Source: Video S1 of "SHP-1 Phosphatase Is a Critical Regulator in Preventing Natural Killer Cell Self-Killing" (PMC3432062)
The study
The authors use lentiviral shRNA to lower the phosphatase SHP-1 in primary mouse natural killer (NK) cells and study the function and fate of these cells in culture, partly with a live-imaging assay for NK cytotoxicity.

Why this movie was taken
It is part of setting up and testing that assay, using normal, untransduced cells. Primary NK cells from C57BL/6NCrl mouse spleen (activated, unlabelled, so visible only in the grey transmitted-light image) are mixed 1:1 with YAC-1 mouse tumour cells, a standard NK target, labelled beforehand with the cytoplasmic dye CellTracker Green CMFDA (green). 7AAD in the medium is a nuclear viability dye; it enters dying cells and appears red. Single merged panel, cells settled on the bottom of a well at 37°C in HBSS with 10% serum and IL-2, 10X objective. The caption gives one image every 25 s (elsewhere the text says 4 per minute); recordings in the study lasted up to 5 h. No clock or scale bar is visible in the frames checked.

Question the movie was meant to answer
How do the unlabelled and green cells behave towards each other, and do the green and red signals change over time, and in which cells?

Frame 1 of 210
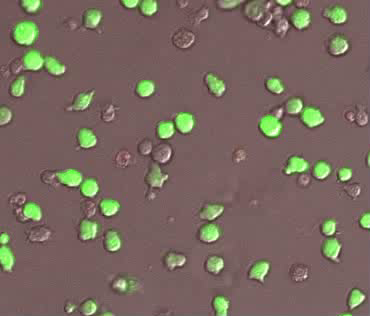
Natural killer cells are meeting tumour targets here, and the assay is about to ask which contacts end in target death. YAC-1 lymphoma cells carry little MHC class I and display ligands for the activating receptor NKG2D, so NK cells normally receive strong activation with little inhibition. In other work, an engaged NK cell adheres, polarises its lytic granules to the synapse and releases perforin and granzymes. Perforin damages the target membrane and granzymes drive apoptosis. An intact YAC-1 cell holds CMFDA in its cytoplasm and excludes 7AAD, so loss of CMFDA signal followed by nuclear 7AAD would report membrane failure.

At the start, most targets are intact: they retain CMFDA, and none shows a clear 7AAD-filled nucleus. Their brightness varies, probably through uneven loading, though the dimmest may already be leaking. Many are round, while others are elongated or pointed, which suggests active cortical remodelling. Several smaller unlabelled cells, presumably NK cells, already touch targets, including one wedged against a bright target in the close-up. A still image cannot separate a synapse from chance contact. A few granular unlabelled cells have a faint reddish tint, so they may be dying already; they could be NK cells or targets that have lost their dye.

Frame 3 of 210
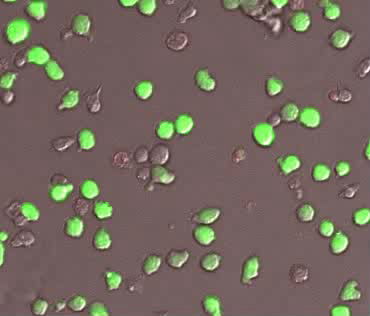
The NK cells are searching and holding contacts, but no killing is visible yet. In the close-up, one unlabelled cell, presumably NK, stays attached to a bright target. The target is first drawn out toward it, then swings beneath it and becomes rounder with a side protrusion. Keeping contact through that movement favours real adhesion, probably integrin LFA-1 binding ICAM-1, over a chance touch, though it does not show that granules have been released. The protrusion could be a response to the NK cell or ordinary cortical activity, since targets without an obvious partner also change shape.

Other unlabelled cells stretch and extend tails, including one near a pointed target, as crawling lymphocytes do through actin-driven polarisation. Additional targets come to rest in the layer, so settling also creates encounters.

Contacted targets keep their CMFDA and show no new 7AAD entry, so their membranes remain intact. The granular, reddish-tinted cells barely move or reshape, which supports their having been dying or dead from the start.

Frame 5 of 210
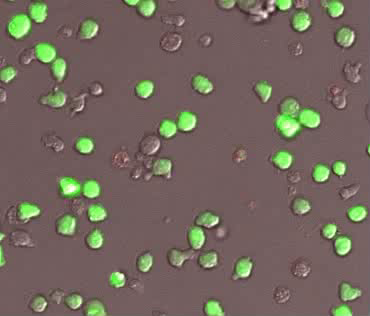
The NK cells are tightening contact with their targets, still without visible killing. The pair followed earlier stays together, and the presumed NK cell now overlaps its target, which has become angular. A second presumed NK cell, lodged between targets, also seems to move over or under a bright YAC-1 cell as that target shifts against two neighbours. This fits integrin adhesion combined with actin-driven spreading or crawling, which would widen the contact. The NK cell may be pulling the target, but drift could also bring them together. The brighter overlap is probably optical superposition, so it need not mean a change in CMFDA.

Other unlabelled cells quickly switch between elongated, lobed and tailed shapes, consistent with active searching. More unlabelled cells settle into the layer, including granular ones that may already be damaged, so not every new abnormal cell was killed here. Contacted targets keep CMFDA and show no clear new 7AAD entry; their membranes appear intact, though granule release or early apoptotic signalling could precede that readout.

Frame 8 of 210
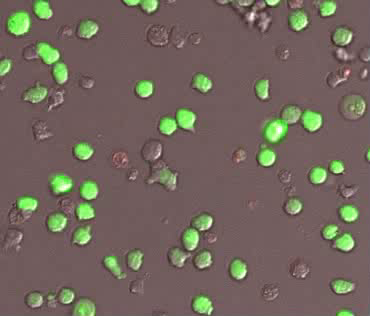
The cells' actin cortices are remodelling within tens of seconds, and some unlabelled cells are spreading on targets, but no intact target has visibly died. Beside a dim YAC-1 cell, several small, separate unlabelled bodies draw into one angular, pointed mass that hugs it. This fits presumed NK cells flattening against a target, although the target's own protrusions could contribute. A lone round YAC-1 cell stretches into a dumbbell, then forms a broad end and thin tail. This looks like lymphocyte polarisation rather than division, and it keeps its CMFDA.

7AAD signal becomes stronger in a CMFDA-negative body touching an elongating unlabelled cell. It was already faintly positive, so this is probably progressing death, but its identity is unknown. A large, dim cell drifts in with low CMFDA already, so its loss was not witnessed.

The two brightest targets keep pale patches and blurred edges while the unlabelled cells last seen beside them stay hidden, so those presumed NK cells are probably still over or beneath them, lifting the targets slightly out of focus.

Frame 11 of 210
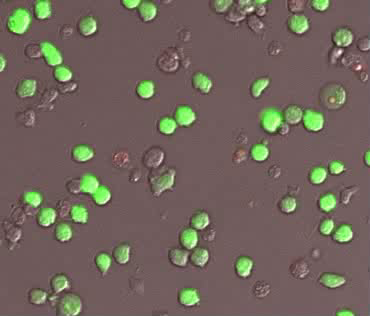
NK cells are re-emerging from over or under their targets, still in contact, and target membranes still hold. In the close-up, the bright YAC-1 cell that carried a pale patch loses it and meets a labelled neighbour, while an unlabelled cell reappears at its opposite side and stays attached. A second bright target likewise ends up with a small unlabelled cell beside it. Both targets had such a partner before the patches formed, so these are probably the same presumed NK cells, hidden for a couple of minutes while they crawled across their targets. Adhesion is likely, although granule release cannot be seen.

The dumbbell-shaped YAC-1 cell retracts its tail into a teardrop, and a pointed neighbour rounds up. Both keep CMFDA, which fits reversible cortical contraction rather than blebbing death.

The large, dim cell now shows a small orange spot, possibly 7AAD on exposed DNA. The spot does not fill a nucleus, so an attached or engulfed fragment is also possible. Contacted bright targets remain 7AAD-negative.

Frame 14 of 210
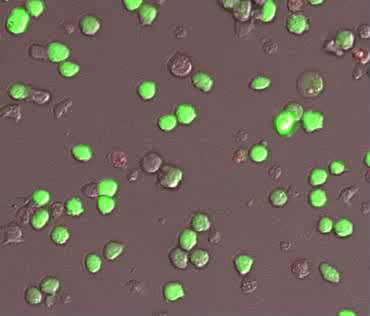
NK cells are turning brief encounters into contacts that withstand pulling, while the targets' membranes still hold. In the close-up, the presumed NK cell stretches as its bright YAC-1 target moves away but stays joined to it. This strengthens the case for adhesion able to bear load, probably through LFA-1 coupled to actin. To the left, an unlabelled cell spreads, compacts, then extends onto a dim YAC-1 cell, forming a new contact that looks like active crawling.

The spread cell mass around another dim YAC-1 cell draws in to a compact, rounded shape, probably by cortical contraction; this could be a tightening contact or retraction. The teardrop YAC-1 cell loses its tail with CMFDA intact, so that deformation was reversible.

The large, dim cell drifts, and its orange spot does not spread, which still favours a fragment or local damage. Another large, dim cell leaves abruptly without visible debris, more likely floating off than lysing. No contacted bright target gains clear nuclear 7AAD.

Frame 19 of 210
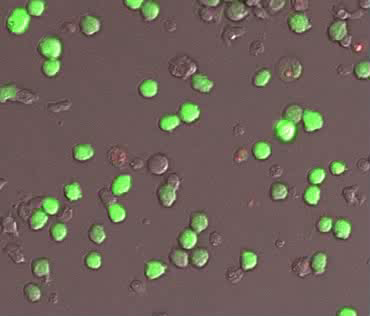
One presumed NK cell now bridges two targets, so a conjugate need not be one-to-one. In the close-up it begins against one bright YAC-1 cell of a touching pair. The targets part, one drawing out briefly toward it, and the NK cell ends up touching both. Adhesion and actin-driven crawling could wedge it between them, though drifting targets could also open the gap.

At the very bright target in the trio, an unlabelled cell emerges alongside as the pale patch vanishes, then disappears as the patch returns. This supports a presumed NK cell moving over the target, and the patch is not dye loss. The cell mass around the dim YAC-1 cell resolves into a separate unlabelled cell attached at one end, so the contact persists after rounding.

A large unlabelled granular cell turns from round to lumpy against a target, possibly blebbing or overlapped by another cell. No contacted bright target shows clear 7AAD entry, so killing remains unseen.

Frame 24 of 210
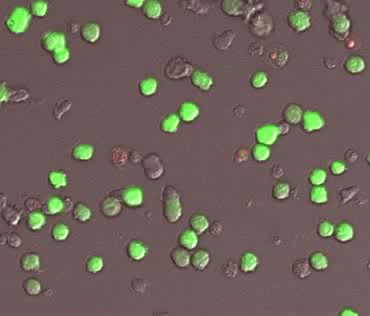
The presumed NK cell bridging two targets appears to make the first visible kill. One bright YAC-1 cell beside it abruptly loses most of its CMFDA within one sampling interval, becoming a slightly larger, smoother, dim cell with a rounded internal outline, probably the nucleus. Such sudden leakage with swelling fits membrane failure, most simply after perforin delivery, though granule release is not visible. Small CMFDA conjugates would escape quickly, while protein-bound dye could explain the residual signal. The nucleus shows no clear 7AAD yet, so dye loss precedes detectable 7AAD staining here.

The presumed NK cell stays attached to the second bright target, which turns angular but retains CMFDA. Damage is therefore confined so far to one partner, as directed secretion would predict.

Elsewhere, the very bright YAC-1 cell loses its pale patch as an unlabelled cell emerges beside it, again favouring overlap. A round unlabelled cell elongates and develops a waist, possibly early division, though polarisation or overlap could look similar.

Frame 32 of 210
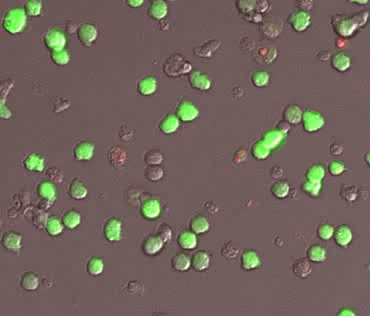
The membrane-failed YAC-1 target is still losing its contents, while a presumed NK cell completes division nearby. After the sudden CMFDA drop, the target's remaining signal declines more gradually and its outline flattens into a faint ghost. This fits a rapid escape of small dye conjugates followed by slower loss of protein-bound dye and cytoplasm through a membrane that does not reseal. Clear nuclear 7AAD is still absent, perhaps because staining lags or the signal is weak. The presumed NK cell stays against the second bright target, which rounds up with CMFDA intact, so contact alone has not yet ruptured it.

The unlabelled cell's waist deepens until two similar round cells sit side by side, confirming the suspected division. Cytokinesis, probably by an actomyosin ring, fits IL-2-activated NK cells proliferating, though identity rests on lack of label.

Elsewhere, the elongated dim YAC-1 body resolves into a compact target with an unlabelled partner still attached. Several bright targets grow knobbly yet retain CMFDA, so cortical activity or early blebbing remain possible.

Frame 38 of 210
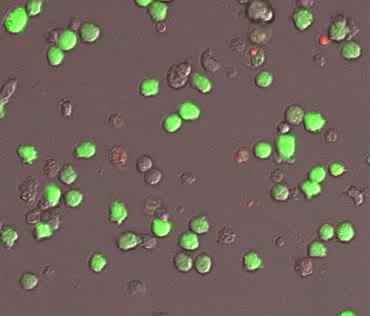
The ruptured YAC-1 target is now probably admitting 7AAD. Its ghost has lost nearly all CMFDA, and a faint yellow-brown tint has emerged inside it, as expected if weak 7AAD staining of exposed DNA overlaps residual dye. The signal is still far from a bright nucleus, so 7AAD clearly lags CMFDA loss in this cell. An unlabelled cell remains between the ghost and the second bright target, which still holds its dye and briefly becomes pointed.

Just below, the presumed NK cell swings around its dim YAC-1 partner, and the two stay joined while both deform. This again suggests load-bearing adhesion without membrane failure. The very bright target in the trio separates from its labelled neighbour and pivots, but keeps an unlabelled cell at one end; its momentary brightening probably reflects tilt or focus.

Several targets, including one with no obvious partner, grow and retract lobes while retaining CMFDA, so cortical contractility or early blebbing remains possible. The newly divided cells pivot but stay touching.

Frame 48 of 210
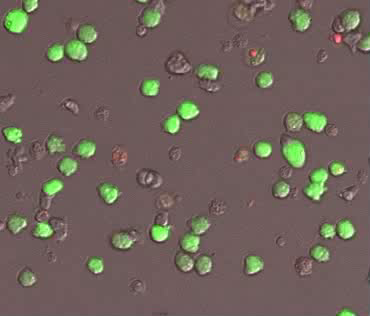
The NK cells are treating targets as surfaces to crawl over, not just points to grip. Near the large granular cell, a crescent-shaped unlabelled cell elongates, reaches a bright YAC-1 target, passes across it and ends flattened on the far side. Another presumed NK cell breaks from, or barely stays joined to, its dim target, then returns and slides around it. Both targets keep CMFDA. In the close-up, an unlabelled cell is drawn out between one elongating bright target and a second conjugate, so adhesion links several cells into a chain.

An isolated, bright YAC-1 cell on the right is admitting 7AAD without rupturing: a yellow spot, probably nuclear, has been strengthening inside it while most of its CMFDA stays. A leak small enough to spare CMFDA, or early death unrelated to an NK cell, would explain this, since no partner is attached.

The ruptured ghost drifts clear of the conjugate, still only faintly tinted. In the upper-left trio, the middle target dims and looks larger and smoother just as the unlabelled cell beside it disappears, so overlap and lost focus explain this better than leakage.

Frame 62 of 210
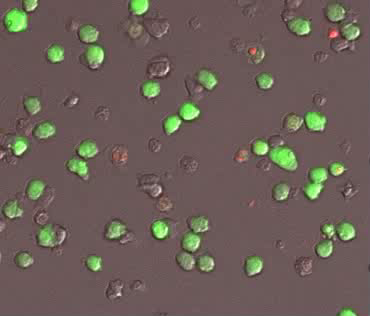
The NK cells have probably made a second kill. Near the top edge, a YAC-1 target already held by unlabelled cells loses nearly all its CMFDA within about a minute, leaving a yellowish centre inside a pale, swollen halo. As in the first rupture, rapid leakage with swelling fits perforin-mediated membrane failure. A presumed NK cell remains spread beside it. The first ghost shrinks to a compact orange-brown body, making weak 7AAD entry more likely.

Two other NK-contacted targets seem to leak and then reseal. One loses about a third of its CMFDA brightness within about a minute as the unlabelled cell shifts onto it, then holds steady; its neighbour falls by a similar amount over about two minutes. An isolated target hardly fades meanwhile, so bleaching is not the cause, although a change of height could add to it. In cytotoxic T cells, sublethal perforin pores of this kind are reversible (PMC8410835).

In the close-up, one knobbly YAC-1 cell travels about two cell diameters and meets another target with CMFDA retained, more like contractile, bleb-like crawling than death. The dimmed trio target brightens again with an unlabelled cell attached, so its dimming was optical.

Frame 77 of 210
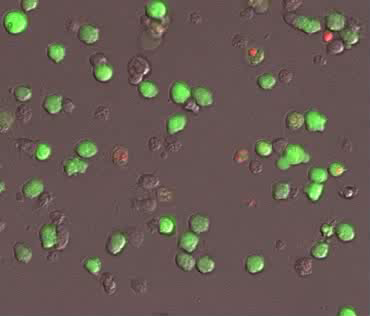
The NK cells are still switching from searching to holding, and this interval adds no clear new rupture, but one target begins to admit 7AAD. Beside the large, lobed YAC-1 cell, a smaller bright target turns steadily yellower while keeping almost all its CMFDA. An unlabelled cell lies between the two, so a small, slow membrane leak after an NK hit is possible, as is death without one.

In the close-up, an unlabelled crawler elongates, compacts, and ends beside a YAC-1 cell that has moved toward it. Higher up, an unlabelled cell slides from beneath a bright target and stays attached as the target rounds up. Near the centre, a presumed NK cell remains between two targets as they come together and the former labelled neighbour is left behind, consistent with adhesion under tension.

The large target itself changes from smooth to broadly lobed. Pressure-driven blebs, possibly early apoptosis, would explain this, since CMFDA fills the lobes. The knobbly target's pale tip merges into changing lobes, favouring a bleb over an attached cell.

The second ghost keeps a pale balloon, probably detached or swollen membrane, while its core turns more orange. Slow 7AAD entry is plausible, though an overlapping unlabelled cell complicates the reading.

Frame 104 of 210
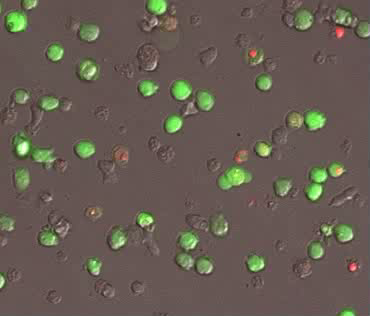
The NK cells keep recruiting targets, and one YAC-1 cell is probably dying while still holding its CMFDA. In the close-up, the lobed bright target holds large, smooth bulges at both ends for about ten minutes instead of retracting them, and its body turns granular. Its body also gains a yellow tint that a bright, unaffected target nearby does not, so 7AAD is probably seeping in through a membrane too slightly damaged to spill CMFDA. Sustained swelling where cortex has pulled away fits dying-cell blebbing, although a target recorded without NK cells in this study also grew a giant CMFDA-filled bulge, so NK attack is not required. The cell also travels about three diameters, with a small unlabelled cell moving beside it, so drift or pushing may contribute.

Lower down, an unlabelled crawler reaches a dim YAC-1 cell with its narrow tip, then compacts against it. That target elongates and parts from its labelled neighbour but keeps most of its CMFDA. In the trio above, a presumed NK cell wedges between two targets for many minutes, ending triangular, without killing either.

The first ghost, displaced among crawlers, gains a more distinct orange core, strengthening the case for slow 7AAD entry. A strongly 7AAD-positive cell near the lower right appears already stained, so its death was not witnessed.

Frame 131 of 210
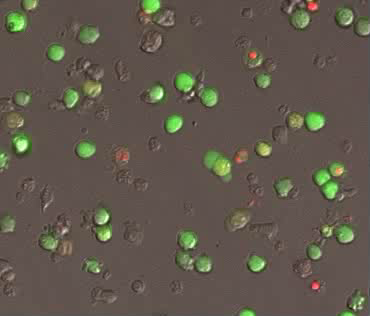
The NK cells are now killing more slowly and in several places, with at least two targets probably losing membrane integrity over about eleven minutes. A YAC-1 cell in the upper left, crowded by unlabelled cells, turns yellowish while losing only part of its CMFDA. Another, below the centre and contacted by an elongated unlabelled cell, loses more of its dim CMFDA, yellows and ends swollen within a pale rim. Slow leakage with weak 7AAD entry would explain both. Neither drop is as abrupt as the first rupture, so smaller or partly repaired perforin lesions, or leakage late in apoptosis, are possible.

In the close-up, an unlabelled crawler leaves a 7AAD-positive cell, stretches and rounds repeatedly, and apparently reaches the knobbly YAC-1 target above. This looks like resumed search and a new contact, although the dead cell was not necessarily its victim.

The lobed target's body becomes markedly yellower while one large bulge remains CMFDA-filled, which strengthens the case for 7AAD entry into the body alone. The first ghost is drawn against a cluster of crawlers and a target; its orange core blurs in places but persists, as expected for DNA that stays stained.

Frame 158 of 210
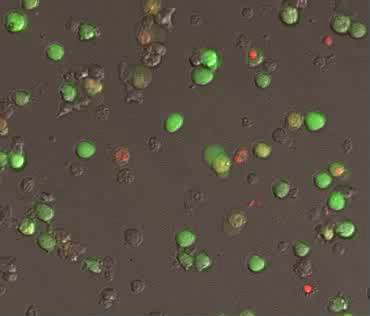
The NK cells have made their clearest kill so far. In the close-up, a YAC-1 target loses most of its CMFDA within about 100 seconds and becomes a larger, hazy cell, about four minutes after an unlabelled partner reached it. Its residual signal then fades over roughly nine minutes. This abrupt leak followed by slow loss repeats the first rupture and fits perforin damage that outpaces membrane repair. The presumed NK cell holds on for several minutes, stretches and then starts to draw away, perhaps detaching.

A second target, at the top edge beside granular cells, drops its CMFDA similarly and later turns yellow-orange, consistent with delayed 7AAD entry. A third, half cut off by the lower edge, leaks abruptly with no partner in view; targets recorded without NK cells in this study sometimes do this too, so its cause is open.

Two bright targets nearby are brought together with unlabelled cells between and around them, yet both keep CMFDA, so being held does not guarantee prompt rupture. In the lower left, crawlers and targets gather into a cluster around the first ghost, which stays orange and becomes granular. The lobed target's main bulge stays CMFDA-filled, suggesting that compartment remains sealed.

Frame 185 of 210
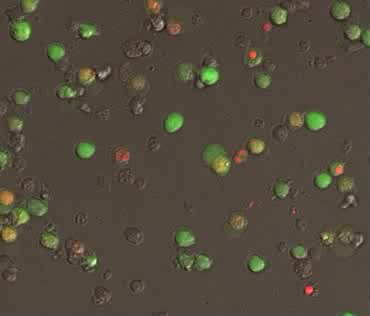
The NK cells are now killing in a burst: four held YAC-1 targets lose membrane integrity within about eight minutes. Near the right edge, one bright target with unlabelled cells attached collapses first into a pale, swollen ghost. A neighbour just above then drops its CMFDA within a single sampling interval and turns yellowish, with an elongated unlabelled cell against it. Near the left edge, a bright target overlapped by an unlabelled cell turns yellow within about two minutes. In the upper centre, a presumed NK cell sits between two bright targets; within about two minutes, one becomes a larger, hazy cell while the other stays bright. This repeats the first rupture and fits perforin delivered locally to one partner, although the survivor may yet be hit.

Isolated targets lose CMFDA only gradually, as bleaching would do, so bleaching cannot explain the abrupt drops. It does not exclude spontaneous leakage: targets recorded without NK cells in this study also sometimes leak suddenly, but none of them takes up a 7AAD tint.

The crowded upper-left target that had yellowed earlier turns orange, strengthening the case for delayed 7AAD entry after leakage. Two tinted cells enter at the left edge already damaged, so their deaths were not witnessed. The lobed target's bulge remains CMFDA-filled.

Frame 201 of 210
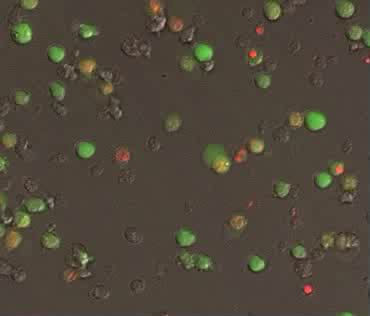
A YAC-1 target with no attached partner abruptly loses membrane integrity. In the close-up, the isolated oval cell keeps strong, slowly fading CMFDA for most of the interval, then drops to a dim cell within a single sampling step and turns yellowish. An earlier NK hit followed by detachment could explain it, with granzyme-driven apoptosis ending in late rupture. Spontaneous death is a real alternative, because targets recorded without NK cells in this study also sometimes leak this suddenly, although those do not yellow. CMFDA loss alone therefore cannot prove killing by a partner.

Nearby, presumed NK cells stretch and re-form around an older ghost, which abruptly loses its pale halo and shrinks to a compact orange body. Collapse of swollen membrane around a condensed nucleus, with 7AAD entering late, would fit; crawler traction may have helped.

Above, a presumed NK cell crosses over the surviving bright target and stays attached beneath it. That target retains CMFDA while its leaked neighbour becomes smaller and more granular, so close contact with an NK cell still has not ruptured the survivor.

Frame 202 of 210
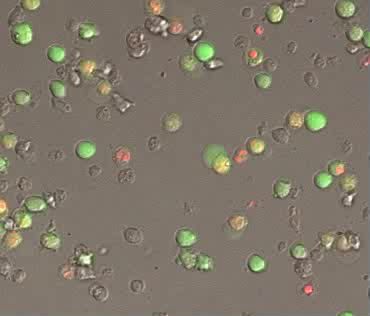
The NK cells keep crawling and reshaping over about 25 seconds, but no new target clearly loses membrane integrity. The transmitted light brightens across the whole field, so paler CMFDA and 7AAD and sharper cell rims are not dye loss or sudden swelling.

The presumed NK cell beneath the surviving bright target stretches from a compact body into a flattened spindle while staying beside it. The target remains round and CMFDA-filled, so the contact is being remodelled, probably by actin, without rupture. In the close-up, a small labelled body draws in from an irregular strip to a compact, angular shape as the unlabelled cells around it rearrange. Traction or its own contraction could do this, and overlap probably adds to its brightness.

A 7AAD-tinted cell slips back into view at the left edge. It had lain there for minutes before drifting out briefly, so it is an old death being nudged about by its neighbours, not a new one. The targets that leaked earlier stay dim or tinted in place, consistent with membranes that have not resealed.

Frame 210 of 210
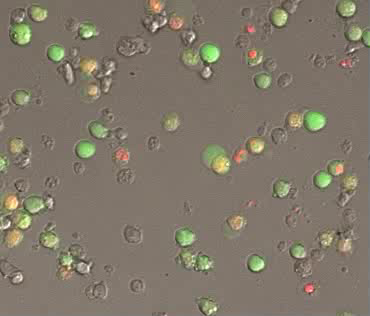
A presumed NK cell appears to tow a living target, with no clear new rupture in these last three minutes or so. In the close-up, the unlabelled cell leads and its attached YAC-1 partner follows, the two moving about three target diameters together, with the target drawn into a teardrop whose narrow end points at the NK cell. That order fits actin-driven crawling pulling through an adhesion, probably LFA-1-based, though the target's own motility could help. The target keeps its CMFDA, so firm attachment again does not mean prompt lysis.

The NK cell under the surviving bright target alternates between spindle and compact forms, and that target also stays sealed. Crawlers shift a leaked orange body, which now shows a pale rim; if it is the ghost noted earlier, its halo may have been folded or hidden rather than lost.

The movie ends with intact, leaked and 7AAD-stained cells side by side. Killing was asynchronous. Where a target ruptured abruptly, CMFDA loss came before obvious 7AAD staining; a few targets did the reverse, taking up 7AAD while still holding much of their CMFDA.

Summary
NK cells crawl, adhere to YAC-1 targets and, in other work, deliver perforin and granzymes across a synapse. Here, intact targets hold CMFDA and exclude 7AAD. At 25 s per frame the movie spans about 87 min (52 min at four per minute).

For nearly 8 min, presumed NK cells searched, slid over targets and held some under tension without visible rupture. At 8 min (frame 20) a target beside a bridging cell lost most of its CMFDA in one step; a second followed at 21 min. Two others then lost about a third and stopped, perhaps resealing. Slower losses with yellowing came between 43 and 54 min, rapid ones at about 56 to 64 min, four more held targets at 67 to 75 min, and one isolated target at 83 min. Perforin attack is the likeliest cause of the early and contact-timed losses, but granule release was not seen.

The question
Partly answered. Unlabelled cells crawl to, cross and hold CMFDA-labelled targets, sometimes several at once (frames 14, 19, 48). Individual targets lose CMFDA, often within one to a few frames (20, 52, 134, 174, 178), and many damaged targets gain a 7AAD tint. Many contacted targets stay filled. In the study's target-only recording, CMFDA also fades, by about 60 percent overall, and about nine of some 50 targets lose it abruptly, the first at about 31 min; none gains 7AAD signal. So abrupt loss alone does not prove NK killing. Early onset, loss soon after an unlabelled cell arrives (frames 124 to 134) and 7AAD tint support it better. NK identity still rests on lack of label.

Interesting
1. The two dyes report different damage. Abrupt ruptures lose CMFDA before 7AAD shows, but several targets take up 7AAD for many minutes while keeping much of their CMFDA (from about frames 25, 60 and 84). Large and small leaks, or NK and spontaneous death, may differ this way. Fairly sure of the pattern. Test: separate-channel traces with graded purified perforin.

2. Two NK-contacted targets lose about a third of their CMFDA near frames 52 to 60, then hold steady while an isolated target does not fade. Membrane repair after a sublethal hit would fit. Moderately sure; focus may contribute. Test: calcium reporter in targets, with repair blocked.

3. A presumed NK cell touching two targets is followed by rupture of only one (frames 20, 178). Directed secretion, or differing target resistance, could explain this. Pattern fairly sure, cause uncertain. Test: labelled NK granules to time each hit.

4. The lobed target keeps a CMFDA-filled balloon while its body tints, so the bleb may have sealed off. A target without NK cells also grew a giant bulge, so blebbing is not specific to attack. Test: bleach the balloon to check continuity.

